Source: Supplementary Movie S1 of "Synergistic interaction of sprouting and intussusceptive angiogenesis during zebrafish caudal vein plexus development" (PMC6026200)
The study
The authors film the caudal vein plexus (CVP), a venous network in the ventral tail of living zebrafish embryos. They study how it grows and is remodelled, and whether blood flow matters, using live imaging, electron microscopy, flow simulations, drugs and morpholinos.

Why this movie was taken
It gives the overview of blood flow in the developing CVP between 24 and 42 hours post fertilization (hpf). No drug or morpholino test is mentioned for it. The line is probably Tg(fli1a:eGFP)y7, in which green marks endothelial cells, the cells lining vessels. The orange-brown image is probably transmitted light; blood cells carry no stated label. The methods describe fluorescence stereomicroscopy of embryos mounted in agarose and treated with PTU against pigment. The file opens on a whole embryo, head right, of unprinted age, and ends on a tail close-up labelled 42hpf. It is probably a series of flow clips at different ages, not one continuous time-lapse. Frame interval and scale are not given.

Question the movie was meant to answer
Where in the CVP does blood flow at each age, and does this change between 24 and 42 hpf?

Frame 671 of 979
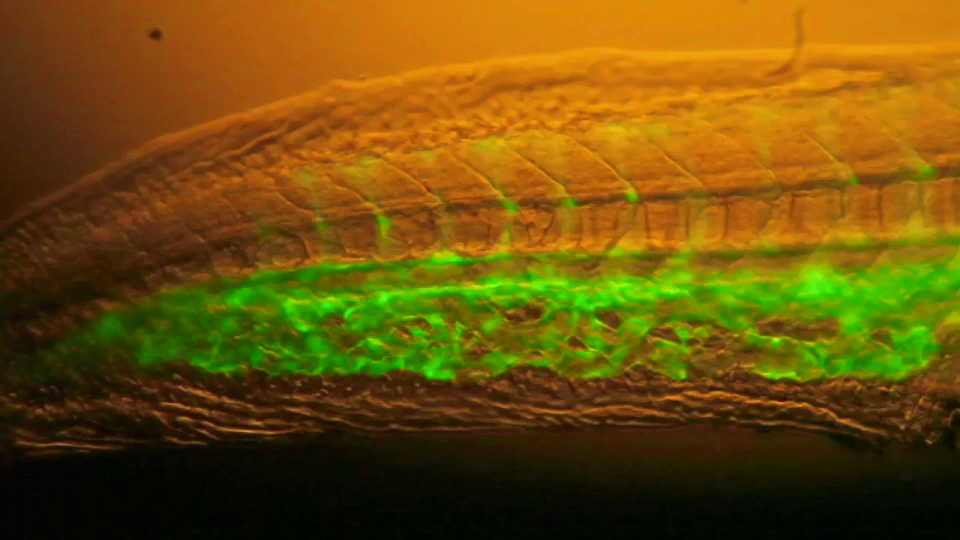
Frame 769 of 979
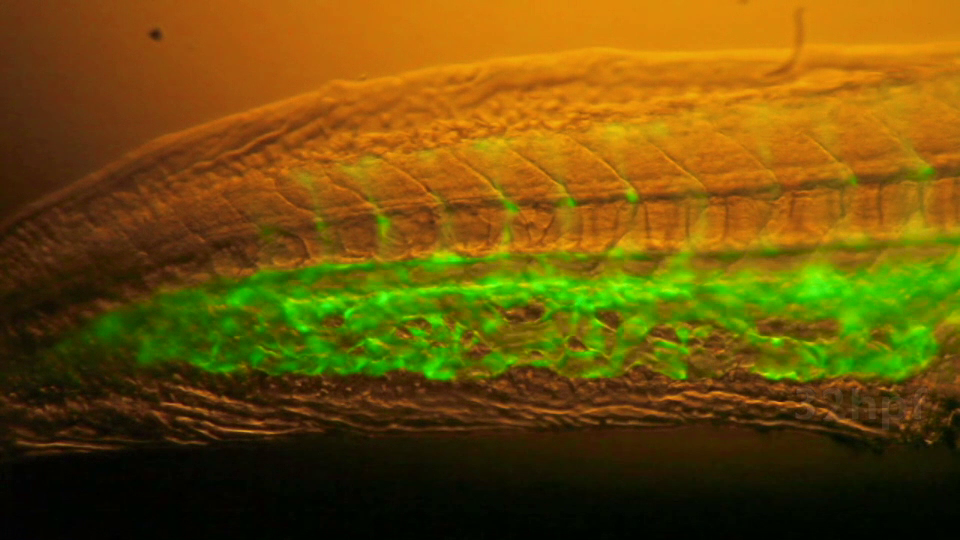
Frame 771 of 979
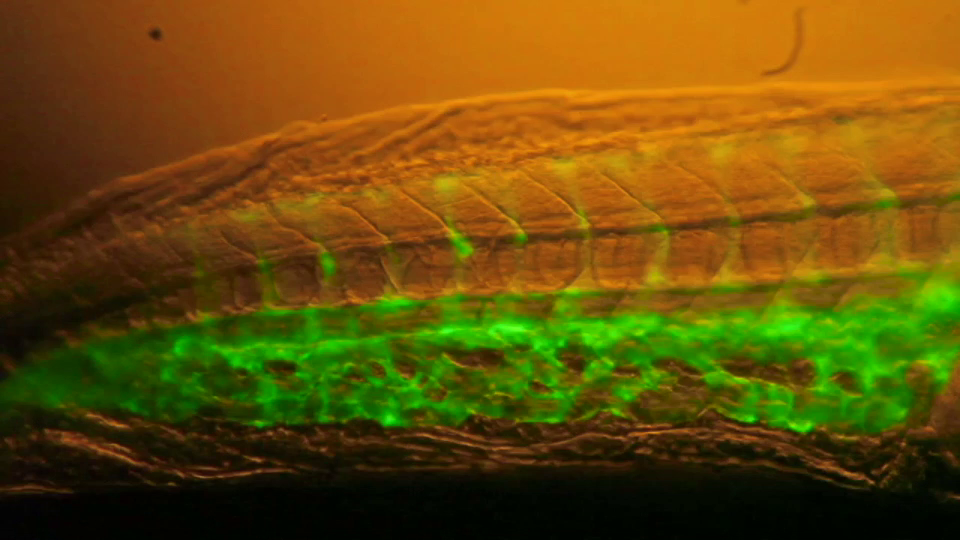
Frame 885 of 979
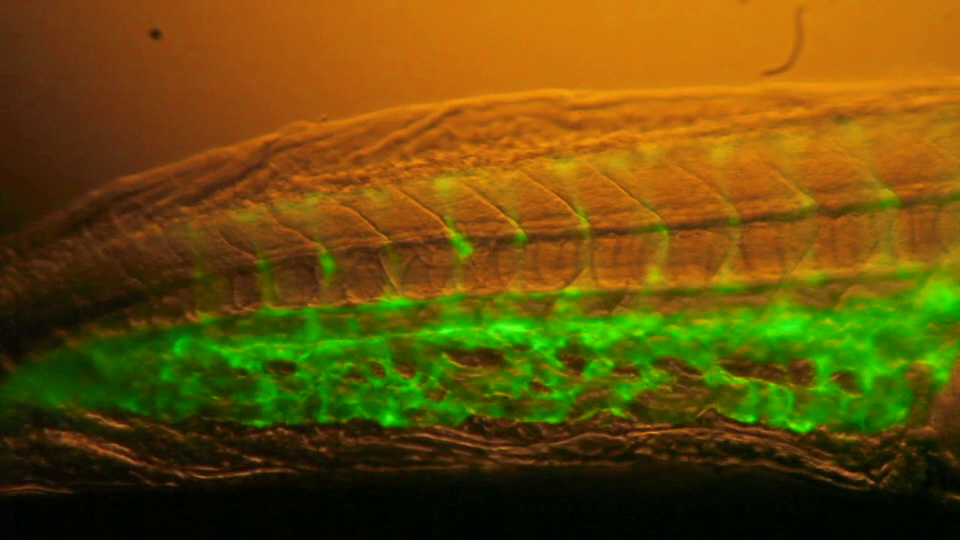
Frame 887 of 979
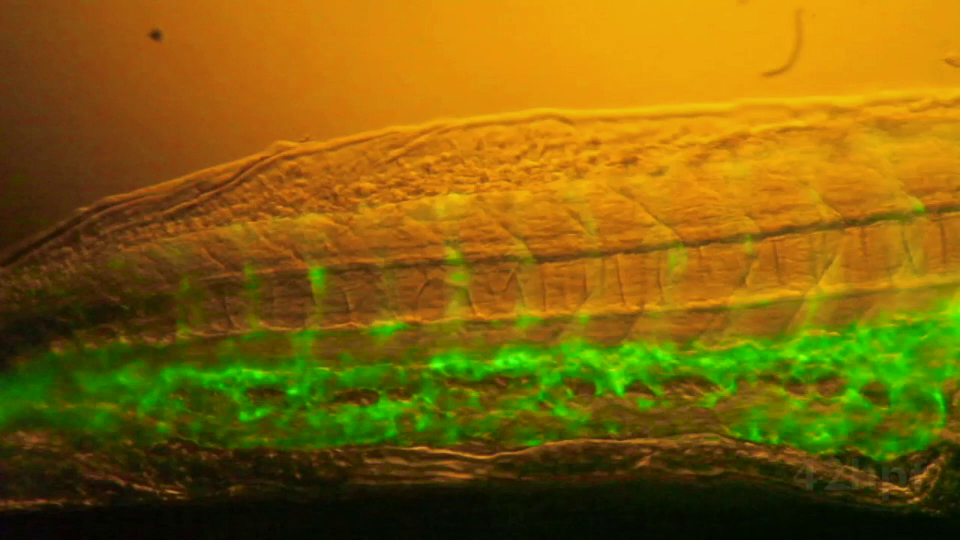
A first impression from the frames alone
Return flow moves from equal dorsal and ventral shares to a dominant ventral channel as tissue islands line up above it. Seen: moving blood takes up both halves about equally at 32 hpf, favours the ventral half at 36 hpf and mostly runs ventrally at 42 hpf. The unlabelled islands, scattered through the mesh at 32 hpf, lie mainly in a row beneath the bright band at 42 hpf. Inference: loss of cross-channels joins islands into a lengthwise partition, or pillars split a lumen, and faster ventral flow reinforces the sorting. Flow already leans ventral at 36 hpf, before the clear row of islands, so the flow bias may come first. The clips are separate and possibly from different embryos, so order and cause are not proven. Other work describes ventral takeover, but island alignment as the partitioning step is worth testing.

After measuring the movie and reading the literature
Tail vein flow shifts to the lower edge
In one zebrafish tail, returning blood goes from weaving through both halves of the vein network at 32 hours to running mainly along its lower half at 42 hours, beneath a row of tissue islands most of which were already in place at 36 hours.

The caudal vein plexus returns blood from the tail artery through a mesh pierced by tissue islands. The first reader saw return flow move ventrally from 32 to 42 hpf as islands lined up above it.

What came out against the claim: island alignment is weak. Depth spread falls from 0.22 at 32 hpf to 0.07 at 42 hpf, but 5 of 17 islands at 32 hpf are probably margin notches. Without them the change is 0.14 to 0.07 (p=0.01), and with two residual ventral spots added at 42 hpf it is 0.14 to 0.10 (p=0.06). Without a motion cut there is no trend. I first thought that ventral islands vanish; the check did not support this in any of three candidates. Cause was not testable.

The flow shift holds, in one embryo. Temporal variance marks the aorta at every age and no track in unperfused sprouts. The ventral half holds 0.44, 0.54, 0.64 and 0.82 of moving-cell signal at 28, 32, 36 and 42 hpf. The trend survives border shifts and contrast normalisation in red, but by area the last step is only 0.58 to 0.60, and in normalised green 0.76 to 0.78. The late change is therefore mostly in signal strength, which may partly reflect contrast. Velocity could not be measured. At 32 hpf 'equal shares' means one or two strands weaving between both edges.

The clips are very probably one embryo, as landmarks match. Ten of 13 islands at 36 hpf match at 42 hpf, better than chance, and 10 of 17 from 32 match at 36 hpf. The reader's suggestion that flow bias comes before the row is not supported, since much of the row is already there at 36 hpf; it is not excluded either, given gaps of 4-6 h.

The source paper reports splitting into dorsal and ventral veins in the median plane after 36 hpf and shows it in Figs 1, 3 and 6. It links the split to flow with drugs and morphants. I found no statement of ventral-dominant flow; its simulation keeps both veins fast. The nearest paper, PMC10706262, states that by 48 hpf most circulating cells use the most ventral branch and that many central meshes never merge. PMC5378338 and PMC8318303 describe related ventral takeover and loop loss.

This is known vein development, seen in one embryo. The matched islands favour a standing row over sorting, but this is a minor point and not secure.

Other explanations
1. Islands move or sort into line, as the first reader suggests (about 0.15 as the main process). For: spread falls from 32 to 42 hpf (p=0.01 after removing margin notches). Against: 10 of 13 match near their 36 hpf positions; the test fails once two residual spots are included. Some matched islands do shift in depth (0.33 to 0.41), so small movements are not excluded.
2. Ventral islands disappear, leaving the row (about 0.3; I first favoured this and the check went against it). Three 36 hpf islands lack a match. Two of them (depths 0.68, 0.62) still have a low-motion spot at the mapped place at 42 hpf; the third (0.88) is a notch in the lower margin, not an island. So 0 of 3 is a proven loss.
3. Detection: fast ventral flow blurs small ventral islands out of the mask, so alignment looks sharper at 42 hpf (about 0.4 as a substantial contributor).
4. Optical masking of dorsal cells by bright GFP or focus (about 0.1 as full explanation, likely partial). For: relative contrast falls from 36 to 42 hpf dorsally and also in the aorta, but little ventrally (0.155 to 0.141). Against: normalised red still rises to 0.77.
5. Flow bias precedes the row: cannot be ordered from clips 4-6 h apart.
6. Different embryos (under 0.05): vessel landmarks and islands match.

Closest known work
Nearest, PMC10706262 (opened by search terms): same plexus, endothelial and red-cell labels. By 48 hpf most circulating cells are restricted to the most ventral branch; meshes grow, reshape and merge; redirection occurs by lumen collapse or closure in the central part; most central meshes do not merge by 2.5-3 dpf. Same: ventral takeover, and mesh merging not the sole cause. Different: no dorsal/ventral share in the passages read.
PMC5378338 (opened): flow starts in the dorsal CVP at 28 hpf, divides, and the ventral part becomes the main vessel, dorsal flow lost at 35 hpf. Same direction; earlier than in this movie; linked to Yap/Taz.
PMC8318303 (opened): ventral capillaries become the caudal vein as loops fall from 8.47 (36 hpf) to 2 (54 hpf), with growing velocity difference between branches at later stages.
PMC8175082 (abstract only): pillars normally fuse to split a vessel in two.
PMC5054008 (opened, no matching terms).
What is left as new: only the share at each age and the island matching in one embryo.

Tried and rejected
My first reading, that small ventral islands drop out by 42 hpf, is withdrawn: two of three candidates still show low-motion spots and the third is a margin notch.
Space-time plots for velocity gave no reliable lag even in the aorta, so they say nothing about speed.
Dark patches without a motion cut show no alignment trend (area-weighted SD 0.15, 0.19, 0.17, 0.20; unweighted 0.19, 0.22, 0.21, 0.28); they include dark perfused lumens, but this result goes against the alignment claim. The motion cut that restores it can itself hide islands inside fast flow.
ISV-only alignment for 36 to 42 hpf stopped near the edge of the scale range and may be one segment off; island matching was used with randomised and mirrored nulls. It searches many alignments, and several islands share a match.

